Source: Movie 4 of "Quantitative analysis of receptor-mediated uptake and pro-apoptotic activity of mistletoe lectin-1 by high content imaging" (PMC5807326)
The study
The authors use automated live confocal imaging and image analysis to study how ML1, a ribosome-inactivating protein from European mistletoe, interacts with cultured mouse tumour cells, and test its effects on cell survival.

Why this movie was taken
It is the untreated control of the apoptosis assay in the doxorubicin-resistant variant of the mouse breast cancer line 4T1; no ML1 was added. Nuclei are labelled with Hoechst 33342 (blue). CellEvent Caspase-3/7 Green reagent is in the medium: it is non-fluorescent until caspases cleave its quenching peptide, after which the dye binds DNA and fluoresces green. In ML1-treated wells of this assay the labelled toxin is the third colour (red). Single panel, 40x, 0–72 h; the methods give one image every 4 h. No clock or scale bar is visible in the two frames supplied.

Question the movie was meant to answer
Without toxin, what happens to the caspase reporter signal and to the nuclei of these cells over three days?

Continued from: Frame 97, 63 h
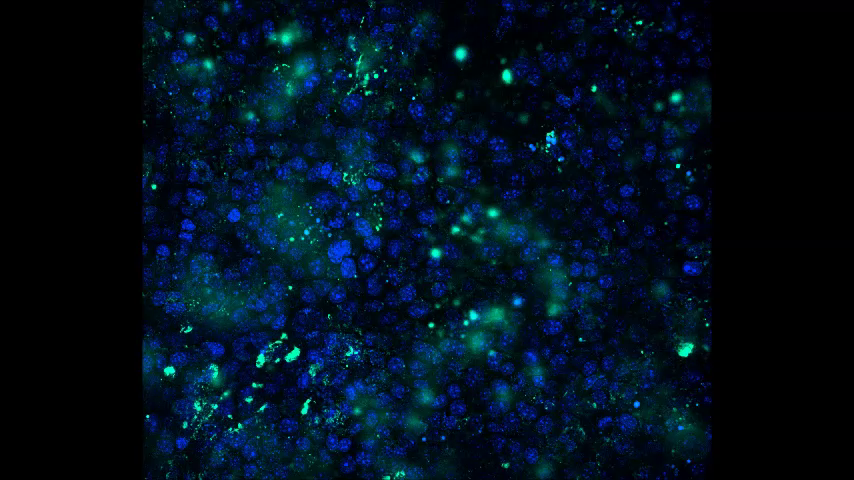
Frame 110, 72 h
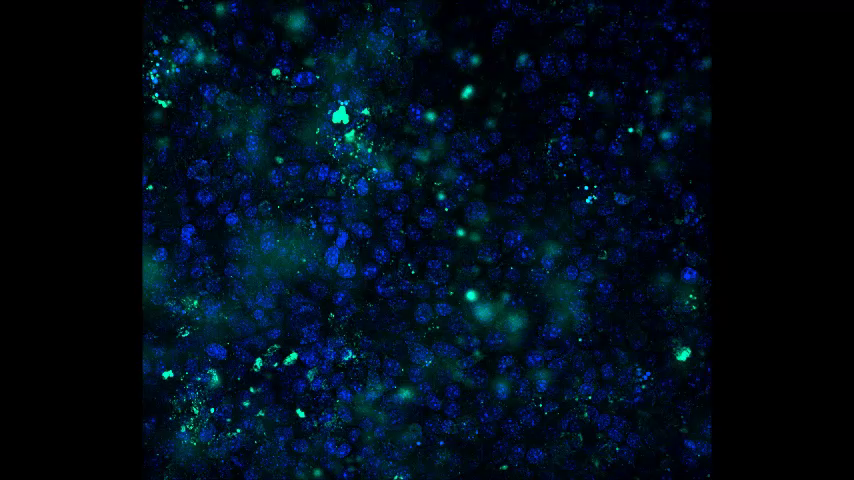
Most untreated cells remain alive at three days, although individual cells probably still die. Left of and above centre, a dense CellEvent-positive clump with Hoechst-bearing fragments appeared late in the interval, where caspase-silent nuclei had lain just before. Caspase activation and nuclear breakup within a few hours could explain it, but settled corpses could too, since a labelled burst a few nuclei away had vanished early in the interval. The same doubt applies to new mixed fragments at the upper-left edge. At lower right, a string of small Hoechst-rich beads with little CellEvent has also appeared and may be another nucleus fragmenting.

The enlarged, lobed nucleus left of centre was replaced early by two smooth nuclei, which then shifted apart. Polyploidy now looks unlikely: it was either two overlapping nuclei or a cell in prophase that divided, so proliferation may continue.

The mixed cluster right of and above centre soon scattered into a few small bodies. At lower left, a spread of round labelled bodies flared over the older debris and largely faded again, whereas the anchored pieces beside it and the right-margin clump kept their places and thinned. The reporter therefore reflects background death and slow, incomplete clearance, with no collapse of the sheet; its cause remains unresolved.

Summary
Untreated, doxorubicin-resistant 4T1 cells kept most of their visible nuclei intact and caspase-silent while scattered cells died and their remains were slowly cleared. When executioner caspases activate, they dismantle the cell and free the CellEvent dye to bind DNA, so the signal marks both dying cells and the material they leave. At 0 h, CellEvent labelled only a few sites. From 12 to 16 h, labelled fragments appeared in patches while chromatin plates and paired bars indicated continuing division; by 20 h roughly 15% more nuclei were visible. Labelled material then expanded sharply and peaked near 32 h, when compact bodies had opened into granular rosettes, probably corpses spilling dye-bound chromatin over survivors. From 36 h it shrank at every time point, although new mixed clusters at about 64 and 72 h suggest that some cells still died. Loose bodies rearranged, while the lower-left remains stayed anchored and eroded. Hoechst faded progressively from about 24 h, and the last clear metaphase-like plate was at 48 h.

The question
Without toxin, the caspase signal rises and then falls: it covers about 0.3% of the field at 0 h, 1% at 16 h, 7% at 20 h, 32% at 32 h, 15% at 48 h and 3% at 72 h. Some nuclei fragment; most that remain visible stay intact, though dimmer. In the companion movie of the same cells with ML1, labelled area is similar at 32 h, but then rises to about 60% at 48 h and is still about half at 72 h, when almost no caspase-silent nuclei remain. The control is thus not caspase-silent, and the wells separate clearly by labelled area only after 32 h. How many control cells die stays uncertain: debris and haze enlarge the labelled area, focus changes hide nuclei, and 4 h sampling loses individual fates. Intact nuclei do not prove viability, caspase-independent death would go unseen, and one field per condition cannot give the size of ML1's effect or the cause of the background death.

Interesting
1. CellEvent peaks and then declines without toxin (16, 32, 72 h). A temporary wave of death could be followed by debris loss. Bleaching or focal drift could contribute, but the ML1 well stays bright over the same 72 h, so a failing reporter is unlikely to be the whole cause if imaging was matched. The trigger is unknown; Hoechst and repeated short-wavelength light can themselves cause arrest and apoptosis (PMC6123973). Counting first-time caspase activation in tracked cells, with a membrane-integrity dye and separate dye and light controls, would test it.

2. Anchored remains erode while nuclei move around them (32–72 h); bright area in the lower-left masses falls from about 30% to 2%. Neighbours may engulf fragments, or nucleases may digest spilled DNA: DNase I in human serum strips DNA from late apoptotic cells without phagocytes (PMC4047901). Persistence is fairly secure; mechanism is a guess. Membrane-labelled survivors, z-stacks and DNase or engulfment inhibitors would separate these.

3. Hoechst in the typical nucleus falls to about 35% of its starting brightness by 72 h, and mitoses become hard to find after 48 h. Chromatin speckles stay distinct, so dilution through division, efflux or bleaching fits better than focus; another doxorubicin-resistant 4T1 line has raised P-glycoprotein (PMC11491560). Nuclei also rearrange less between late images than early ones, perhaps because a crowded sheet jams. Fading is clear, reduced division only tentative. Pump inhibitors, a histone reporter instead of Hoechst, and EdU labelling at several densities would help.

